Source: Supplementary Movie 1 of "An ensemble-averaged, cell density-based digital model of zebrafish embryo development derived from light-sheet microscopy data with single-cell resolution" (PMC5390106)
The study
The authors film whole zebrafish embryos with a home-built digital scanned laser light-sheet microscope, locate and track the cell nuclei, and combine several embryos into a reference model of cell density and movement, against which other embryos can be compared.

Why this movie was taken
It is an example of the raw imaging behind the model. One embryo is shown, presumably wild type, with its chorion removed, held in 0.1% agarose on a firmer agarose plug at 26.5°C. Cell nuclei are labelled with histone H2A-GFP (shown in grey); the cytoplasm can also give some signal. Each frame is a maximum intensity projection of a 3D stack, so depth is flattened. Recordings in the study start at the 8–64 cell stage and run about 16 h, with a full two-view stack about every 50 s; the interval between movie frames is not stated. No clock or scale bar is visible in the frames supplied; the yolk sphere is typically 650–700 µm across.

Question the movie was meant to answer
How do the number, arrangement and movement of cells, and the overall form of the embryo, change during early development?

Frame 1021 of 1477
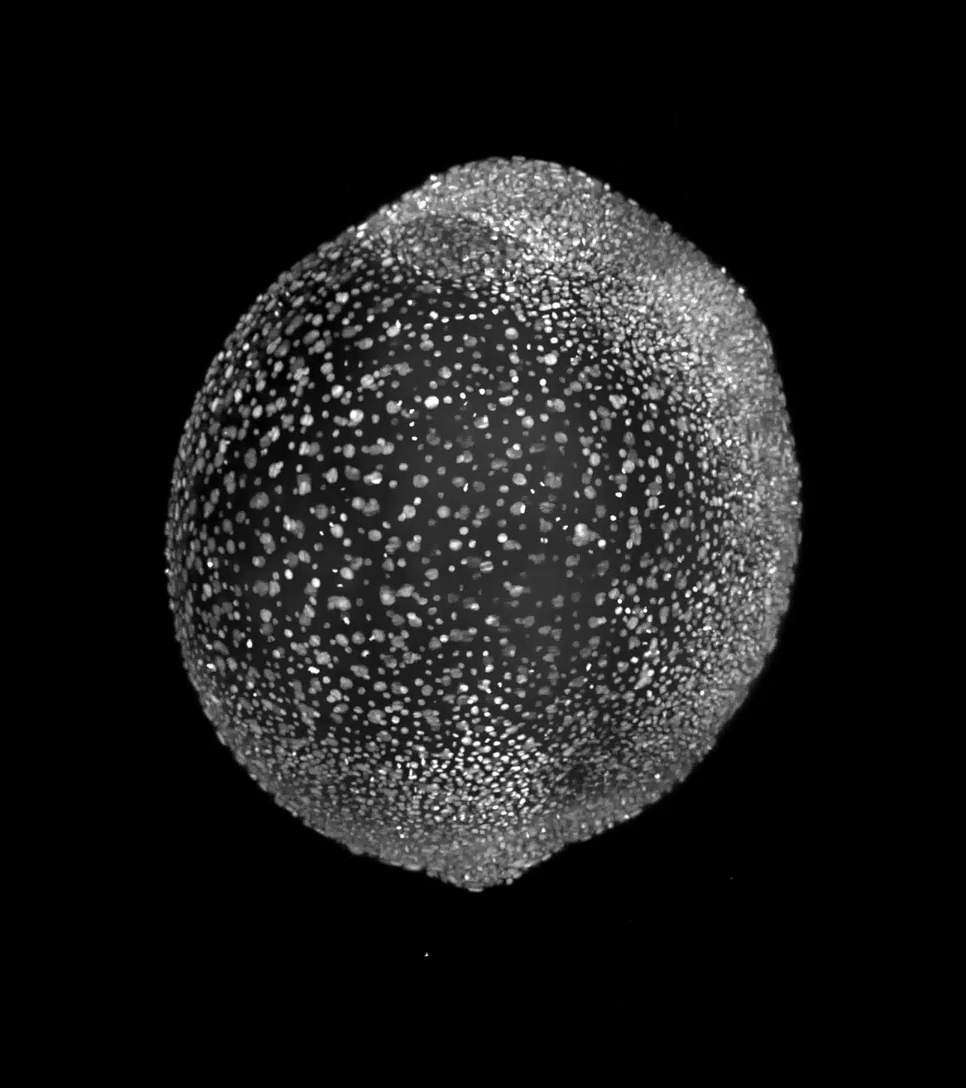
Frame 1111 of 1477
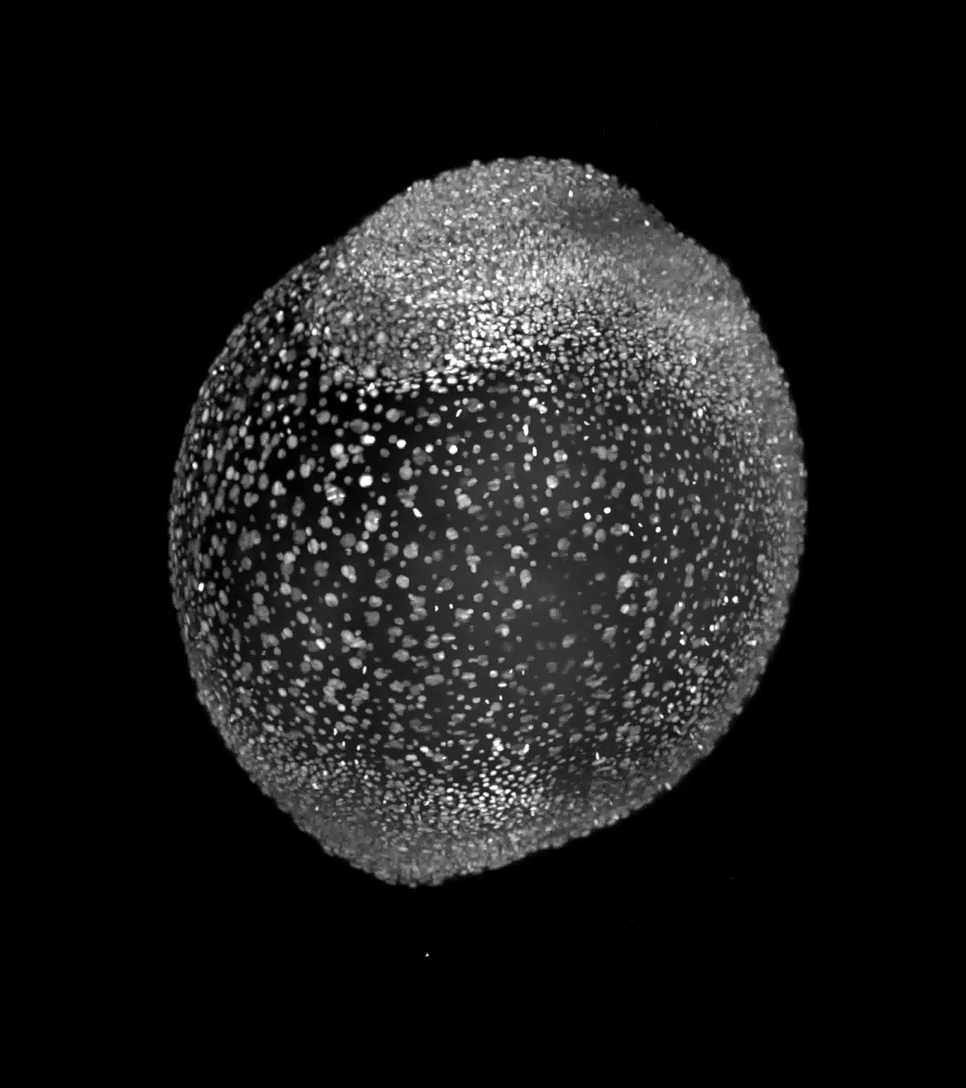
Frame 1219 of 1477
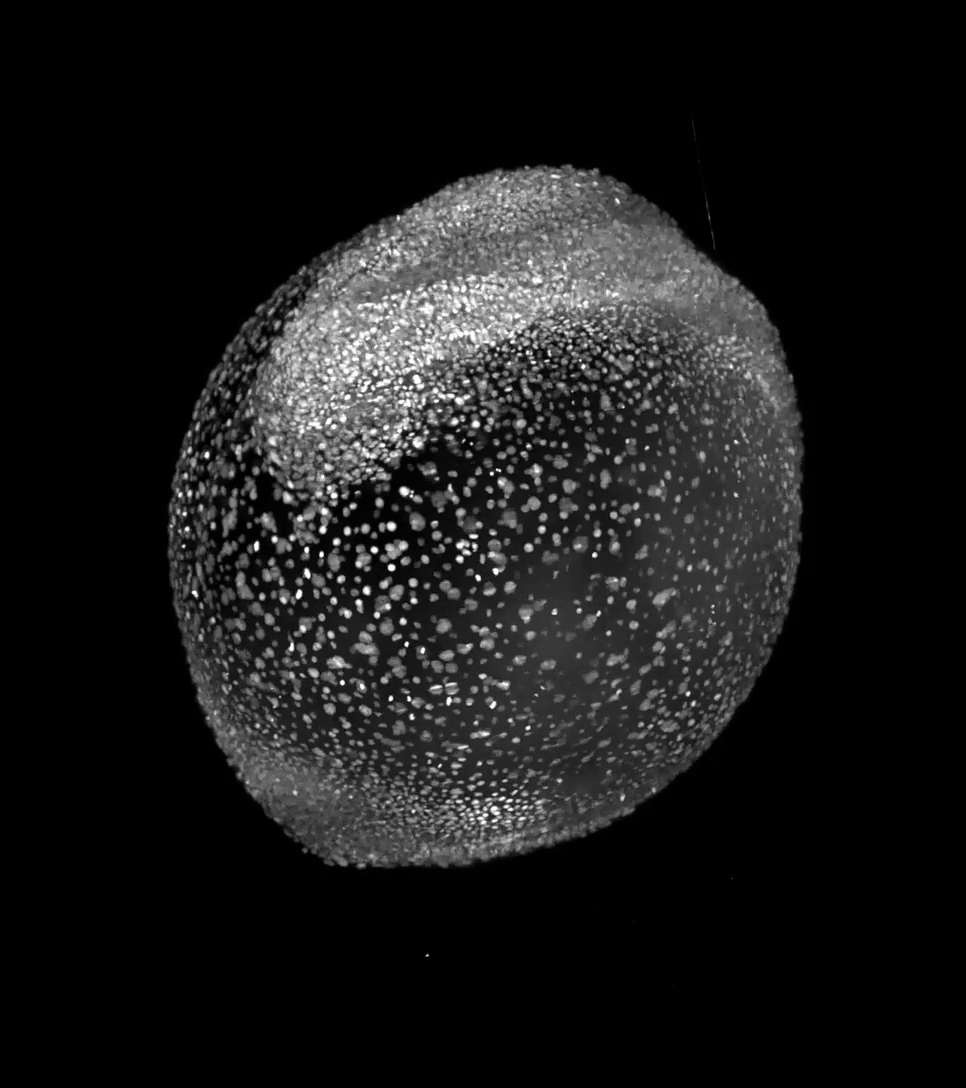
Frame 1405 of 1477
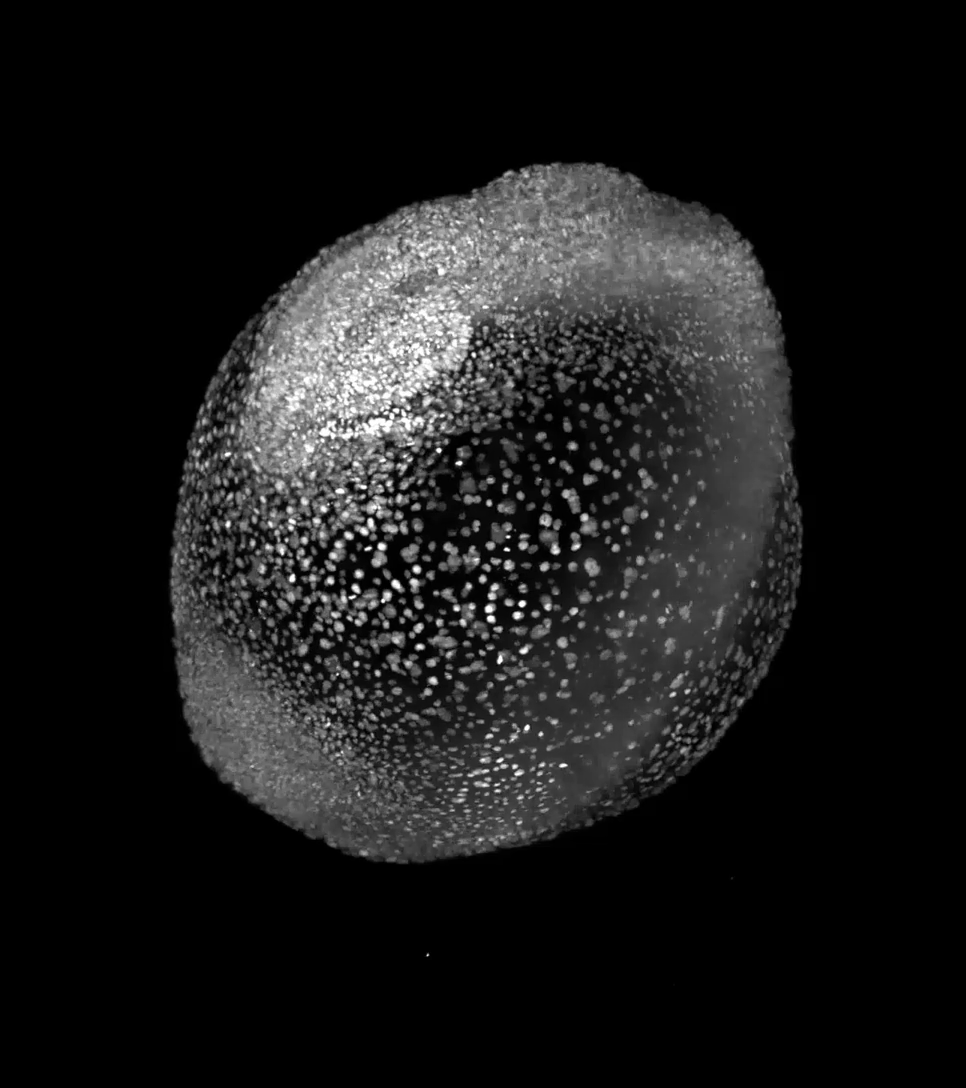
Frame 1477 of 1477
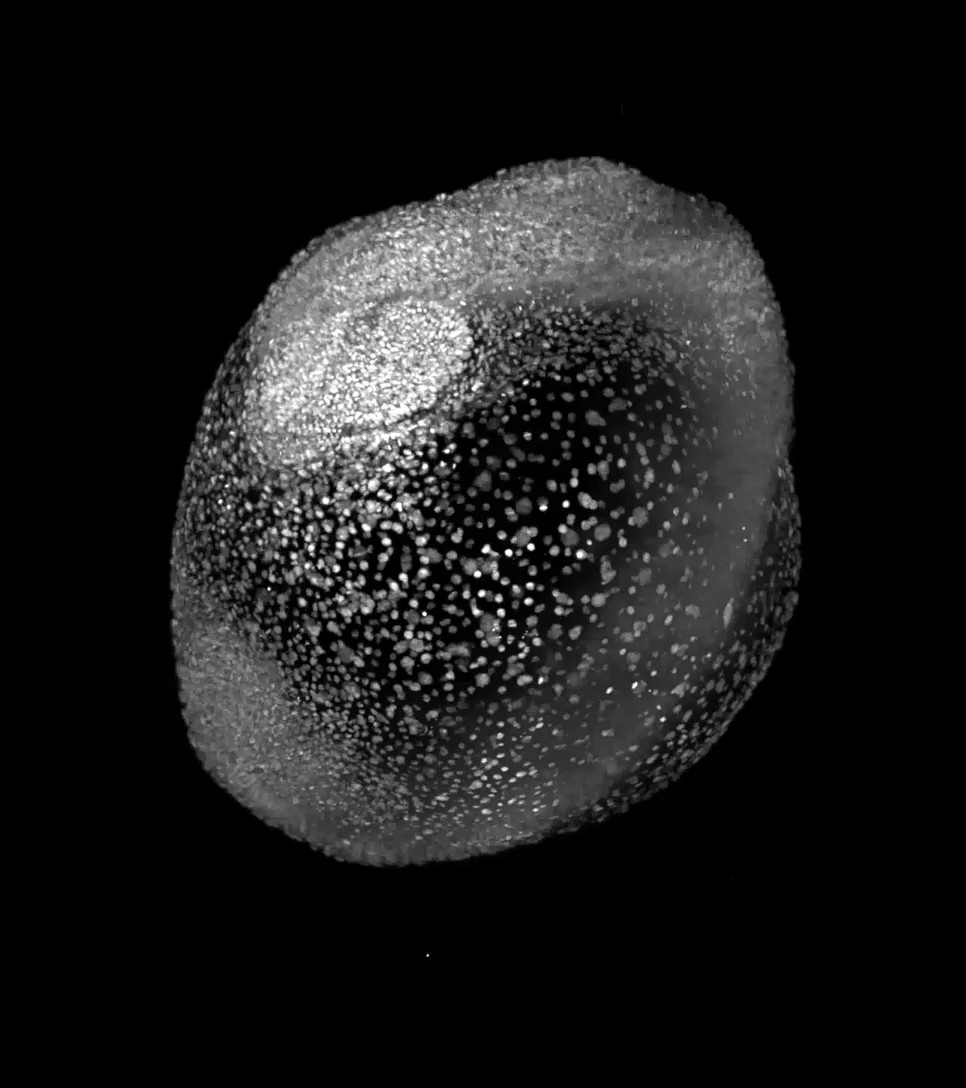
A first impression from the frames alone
The dim oval may be a polster that disperses, with the optic vesicle arising from the neighbouring ridge. Seen: a dim oval of small nuclei leads the head at frames 1013-1111. A brighter ridge lies behind and dorsal to it at frames 1139-1181. By frames 1219-1266 the ridge is the compact mass that later rounds up, while nuclei in the oval's former place are loose, and many later lie scattered over the yolk beneath the rudiment. The notes follow the oval as if it filled with bright nuclei and became optic tissue. Inference: two populations may be involved, with the oval dispersing and the ridge forming the eye. Established: the zebrafish polster is a compact anterior prechordal mass whose hatching-gland cells later spread over the yolk. The sampled frames do not prove which cells go where.

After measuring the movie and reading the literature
The dim front oval does not become eye
In one zebrafish embryo, no nucleus that could be followed passed between the dim oval at the front of the forming head, probably the prechordal cushion that makes the hatching gland, and the eye rudiment, which forms from tissue well behind it.

Two things cannot be tested in this movie: what the oval is, because no marker is present, and what lies beneath the surface, because depth is flattened. There is one embryo and no second movie.

As the head forms, a dim oval of nuclei rolls into view at its front and is clear from frame 1021 to 1111. Later a bright, sharp-edged optic vesicle stands at roughly the same place in the image. The question was whether the oval becomes the eye, or is a separate cushion of prechordal cells, the polster, that disperses.

The motion says they are separate. Of 41 oval nuclei, 13 could be followed to frame 1261 and 5 to 1405, and none entered the tissue that forms the vesicle. Of 75 vesicle nuclei, 15 could be followed back to 1060 and none lay in the oval; shorter relays in both directions agree. Dense flow gives the same result, 0 of 367 points forward and 0 of 509 backward, for two window sizes and several outlines. By frame 1180 the oval's earlier image position holds other tissue, which explains why still frames suggest that it filled with bright nuclei. The vesicle-destined tissue lies on the bright ridge and stays about 170 px from the oval. The ridge part next to the oval mostly ends in front of the vesicle, so 'neighbouring ridge' holds only for its more posterior part.

Dispersal is not shown. The advected oval ends with its projected area unchanged while lengthening into a crescent under the head front, and its density shows no lasting fall. Of 62 loose nuclei over the yolk, 19 could be followed back to 1060, and 2 of those lay in the oval. Some evidence points the other way: 12 of 54 such nuclei lay inside the oval outline at 1330, the count below the head rises by a third, and most oval nuclei were lost before the end. Limited or hidden spreading is therefore not excluded.

Identity as polster is inferred from position and shape. The source paper describes the prechordal plate as a raised island here, shows its loss in oep, and outlines its change into a wide bow by 12 hpf. Marker lines show the polster at 12 hpf and its later conversion to hatching gland, and live imaging shows the eyes evaginating from the neural plate. The first reader's separation of two populations corrects a misleading impression, but it is textbook anatomy.

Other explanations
1) The oval becomes optic tissue. Against: 0 of 13 nuclei to 1261, 0 of 5 to 1405, 0 of 15 backward, no flow exchange. For: the patch brightens from 100 to 134, as overlying bright nuclei in projection would also do. About 4%.
2) The oval disperses and supplies the scattered yolk nuclei. Against: constant projected area, no lasting density loss, only 2 of 19 loose nuclei trace to it at 1060. For: 12 of 54 loose nuclei were inside its outline at 1330, a third more nuclei below the head, most oval tracks lost. About 15%.
3) The oval is other anterior tissue such as anterior neural ridge, telencephalon or placodal ectoderm. For: 22.6% of front-mass points trace into it, although the overlap is at the limb where positions pile up. Against: the source paper's prechordal plate occupies this position. No marker test possible. About 15%.
4) Illumination or display alone. Against: sharp outline and its own velocity relative to the yolk patch. About 3%; attenuation may add to the low brightness.

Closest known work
Nearest: PMC5390106 (source, opened), Supp Fig 7a: prechordal plate as a separate anterior region changing shape to 12 hpf in the averaged model. Same structure; differs in using density outlines, not tracks relative to the eye. Left as new: only the projected tracks in this embryo, which add no new biology.
PMC3123366 (opened at passages): tbx16:GFP polster at 12 hpf, later hatching gland. Same structure with a marker; no eye tracking.
PMC6763433 (opened at passages): klf17 mutants lose polster and hatching gland gene expression.
PMC3898423 (opened at passages): optic vesicles evaginate from eye field cells of the anterior neural plate, 10.5-15 hpf. Same origin of the eye; the polster is not followed in the passages read.
PMC7609436 (opened at passages, abstract): prechordal plate as a cohesive migrating group; earlier stages.

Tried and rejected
Nearest-neighbour linking lost nearly all oval tracks by 1210 (1 of 41), so dense flow and template tracking were used. Template tracking failed for the seed first drawn as 'ridge' (0 of 29 to 1210), and that seed mostly ended in front of the vesicle (3.6% inside). Backward tracking from the vesicle did better (15 of 75 to 1060). The 'in 1405-vesicle' fractions in a check compare earlier frames with a fixed later outline and were dropped; a check repeats the test against outlines of the same frame.

